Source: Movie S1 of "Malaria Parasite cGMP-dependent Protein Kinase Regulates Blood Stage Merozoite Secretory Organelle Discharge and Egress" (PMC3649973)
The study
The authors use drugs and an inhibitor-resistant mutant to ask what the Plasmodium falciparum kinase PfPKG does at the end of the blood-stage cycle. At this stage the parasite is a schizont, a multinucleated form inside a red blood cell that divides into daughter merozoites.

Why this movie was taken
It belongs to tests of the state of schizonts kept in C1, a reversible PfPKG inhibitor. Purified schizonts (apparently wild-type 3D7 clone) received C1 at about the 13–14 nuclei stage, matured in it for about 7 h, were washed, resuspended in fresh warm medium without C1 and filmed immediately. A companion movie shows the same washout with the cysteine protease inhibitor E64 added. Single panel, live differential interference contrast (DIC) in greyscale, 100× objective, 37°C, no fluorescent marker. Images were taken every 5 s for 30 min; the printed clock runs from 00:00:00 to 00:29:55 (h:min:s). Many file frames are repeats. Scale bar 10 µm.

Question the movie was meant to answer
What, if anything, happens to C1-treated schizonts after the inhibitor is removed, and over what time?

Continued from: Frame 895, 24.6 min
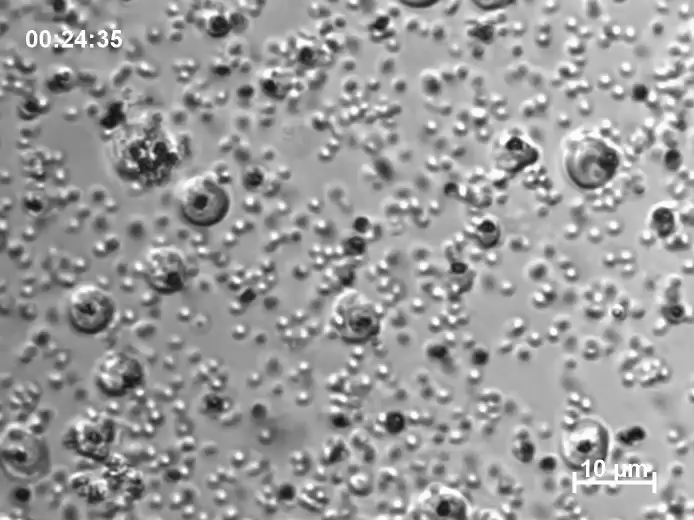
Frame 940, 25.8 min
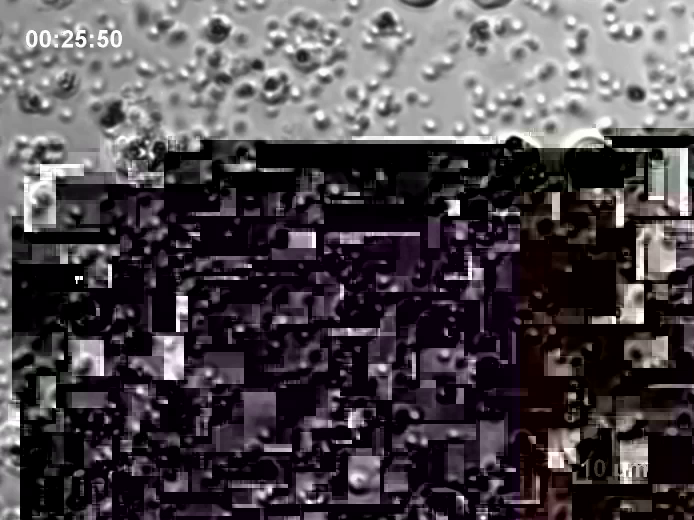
Egress resumes after the pause, as three lumpy schizonts on the left that had outlasted most of the population finally rupture. The one below the left-hand round cell is closed at 25:00 but a loose, dark-centred cluster by 25:15. Its neighbour above and beside that round cell keeps its outline at 25:20, breaks into grains around its pigment at 25:25 and is spread widely by 25:40. The triangular schizont above the granular clump at the lower left also loosens at 25:25 and is scattered around a dark residual body by 25:45. Competent parasites were therefore still present. Rupture within seconds after 25 minutes of waiting again points to slow preparation, probably signalling and proteolysis downstream of PfPKG, rather than slow membrane failure.

Two round cells with smooth contents and compact pigment, the left-hand one and the one at the lower right of the close-up clump, stay closed through 25:45, as does the mid-field cell. This is compatible with lower maturity in the smoother cells, though damage or delay remains possible.

Near the smooth red cell, merozoites line up in shifting chains between pigmented bodies, perhaps held by sticky membrane remnants. Entry is still not seen, and corruption hides most cells at 25:50.

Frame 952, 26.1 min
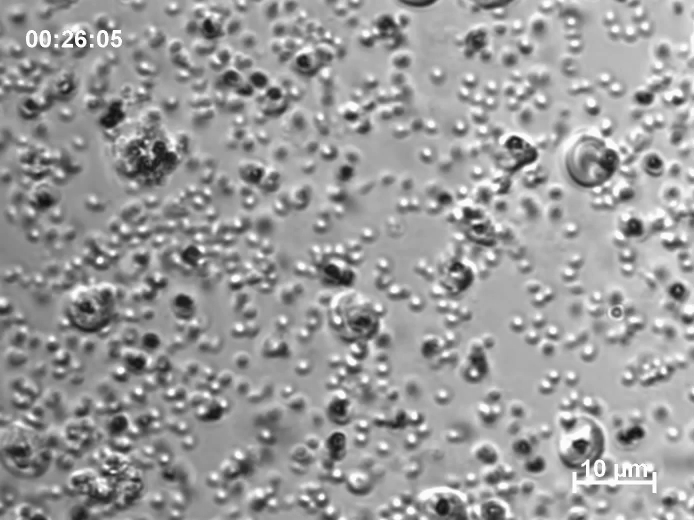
Another late schizont completes egress: the round cell at the lower right of the close-up clump, intact with smooth contents and compact pigment at 25:45, is gone by 26:05, leaving a broad drift of merozoites and dark pigmented bodies. Corruption at 25:50 hides the burst. Smooth contents in DIC therefore did not mark a cell unable to egress; this parasite was competent but needed about 26 minutes.

The survivors are now few: the left-hand round cell, the mid-field cell, the one by the scale bar and a few at the lower edges. Most of the C1-held population has ruptured, leaving a small fraction that is immature, damaged or slow to recover PfPKG signalling. The left-hand round cell looks coarser inside than before, so immaturity is less certain there, though merozoites against its rim may add to the texture.

The pointed, pigmented cell to the left of the smooth red cell has had its tapered shape since the start, so it is probably a deformed or damaged host cell; merozoites now string out along its point toward other pigmented remnants, held perhaps by sticky membrane. The smooth cell is unchanged; free merozoites surround it, but none is seen entering.

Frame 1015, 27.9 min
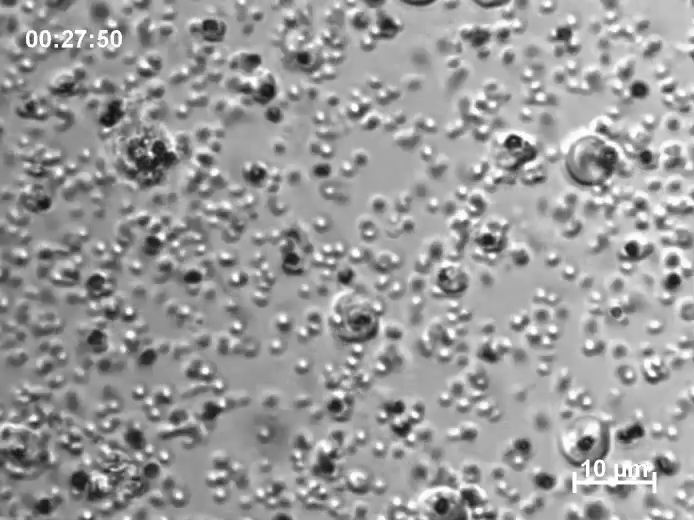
Egress is still not finished: the left-hand round cell, closed at 26:05, is gone by 26:15, leaving merozoites and dark bodies, probably including its haemozoin-bearing residual body. Like the round cell that opened just before it, it had smooth contents that I had read as lower maturity. Both were competent schizonts that needed 26 minutes after washout, and the coarser texture just before rupture may have been late preparation.

A small pigmented body that had come to lie beside the larger bottom-edge cell by 26:05 has dispersed or moved off by 26:20. It was not there at 25:25, so it is more likely a drifting remnant than a schizont rupturing.

No further clear burst follows through 27:50. The mid-field cell, the one by the scale bar and the larger bottom-edge cell stay closed, perhaps immature, damaged or simply slow to complete the steps downstream of PfPKG; appearance alone cannot decide. The granular clump at the lower left keeps the form it has had since the first minutes and sheds no clear brood. Merozoites touch the smooth red cell's upper rim, but no entry is seen.

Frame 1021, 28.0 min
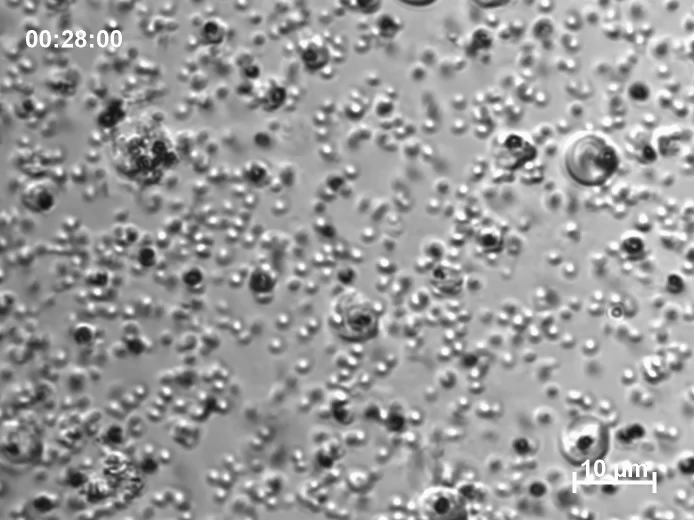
Egress is paused again in these ten seconds: the mid-field cell, the one by the scale bar and the larger bottom-edge cell all stay closed, with no swelling or loosening. That is too short to call them failed, since other schizonts ruptured as late as 26 minutes after washout, but no new brood suggests that few competent parasites remain.

Most merozoites touching the smooth red cell's upper rim at 27:50 have left it by 28:00, with one still at the top and others below. Its outline stays round, and its dimple and dark rim body persist, so that contact looks mostly transient, without visible deformation or entry.

The small pigmented body to the right of the mid-field cell changes from a compact, lobed shape to a flatter one with its pigment at one side. It is the remnant of a schizont that burst at about 16 minutes, so it is probably turning. Elsewhere, free merozoites and pigmented remnants mainly redistribute, probably by diffusion and flow.

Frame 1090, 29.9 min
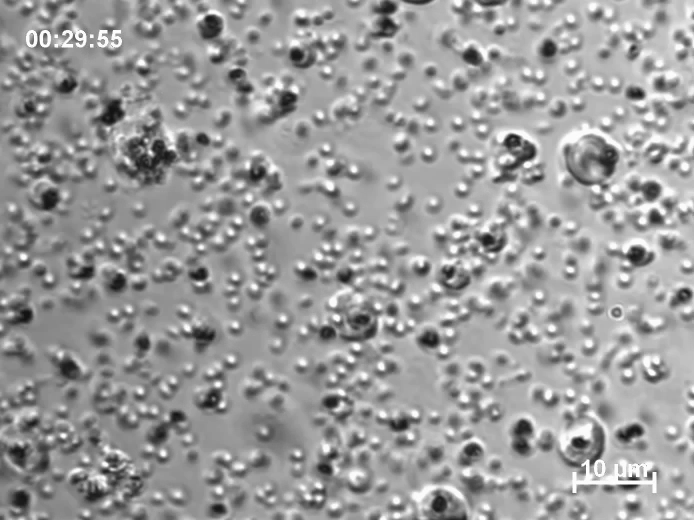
Egress has ended for this recording: no closed schizont ruptures in the last two minutes, and the last clear rupture was at about 26:15. The mid-field cell, the one by the scale bar, the larger bottom-edge cell and one at the lower left edge still hold their pigment within an outline at 29:55, so they may be immature, damaged or too slow to recover. With the pointed cell they are about five of roughly 50 pigmented cells seen at the start. The small pigmented remnant right of the mid-field cell persists, compact and turning.

Merozoites now sit around much of the smooth red cell's rim, and at 29:55 one lies against its upper left side where the outline is slightly flattened. The dark rim body, probably a residual body stuck there since about 9 minutes, is still distinct. Attachment with weak deformation is possible, as are crowding and tilting; no entry is resolved in the whole movie.

Overall, most schizonts held in C1 stayed viable and ruptured between about 8 and 26 minutes after washout. This fits a reversible late block at PfPKG, with minutes of hidden signalling and proteolysis before abrupt membrane failure. This movie alone has no schizonts kept in C1 for comparison.

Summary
Merozoites inside each schizont must break the parasitophorous vacuole membrane and then the red cell membrane. In other work, PfPKG acts upstream, through calcium and SUB1 discharge, so C1 should hold this programme before rupture. At 0 min most schizonts were closed around their haemozoin, and they stayed so for nearly eight minutes. In mid-field one schizont rounded into a rosette by 7:30 and scattered its merozoites at 7:45–7:55; a second followed at 8:45. Rupture then spread: about five cells opened around 12 min, at least eight between 13 and 16.8 min, and at least eight between about 18 and 22 min. In one large schizont merozoites filled the whole host cell at 12:30 and were outside by 13:00, so the vacuole seems to fail first. Egress then thinned to single cells, until five late schizonts opened between 25:00 and 26:15. Each resolved release took seconds after minutes of waiting, which probably covered signalling and proteolysis that DIC cannot show. By 29:55 free merozoites and pigmented residual bodies filled the field, and about five of roughly 50 pigmented cells remained.

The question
C1-treated schizonts remain viable and most egress after washout, mainly between about 8 and 26 minutes. The movie answers this clearly for outcome and timing: compare closed cells at 0:00, the first brood at 9:50, mixed ruptured and closed cells at 18:05, and mostly free merozoites and residual bodies at 29:55. In the companion washout with E64, broods do not disperse over 30 minutes, and one large cell fills with merozoites that stay held, as expected if E64 blocks host but not vacuole membrane rupture (PMC8167364). It answers only partly what state C1 held them in. Minutes-scale release fits a reversible late block after most development, but egress was spread over time, some final maturation could have occurred, and segmentation is not resolved. With no schizonts kept in C1 and no inhibitor-resistant mutant here, the movie alone cannot prove that removal triggered rupture or that PfPKG was the target.

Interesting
1. Touching schizonts often ruptured minutes apart, and two smooth-looking round cells opened only at about 26 min. Each cell may have its own clock set by maturity, C1 loss or proteolysis. I am fairly sure of the spread, unsure of its cause. Filming calcium and vacuole-membrane reporters in tightly synchronised schizonts after washout would locate the variable step.

2. The smooth, probably uninfected red cell became notched beside fresh merozoites at 9:50, stayed distorted to 10:25 and was round by 10:30, with a dark body at its rim from 9:10 to the end. Its internal contour was there from 0:00 and is no sign of entry. This could be a failed invasion attempt or passive bending with an adherent residual body. My confidence is low. Labelled merozoites, added red cells and an invasion blocker would test it.

3. Some broods sprayed outward; others stayed bunched around their pigmented body, one from 12:30 to beyond 17:40. Incomplete separation or sticky membrane remnants could limit dispersal. The difference is visible, its cause a guess. Membrane dyes and electron microscopy, compared with untreated schizonts, could show whether prolonged C1 arrest contributes.

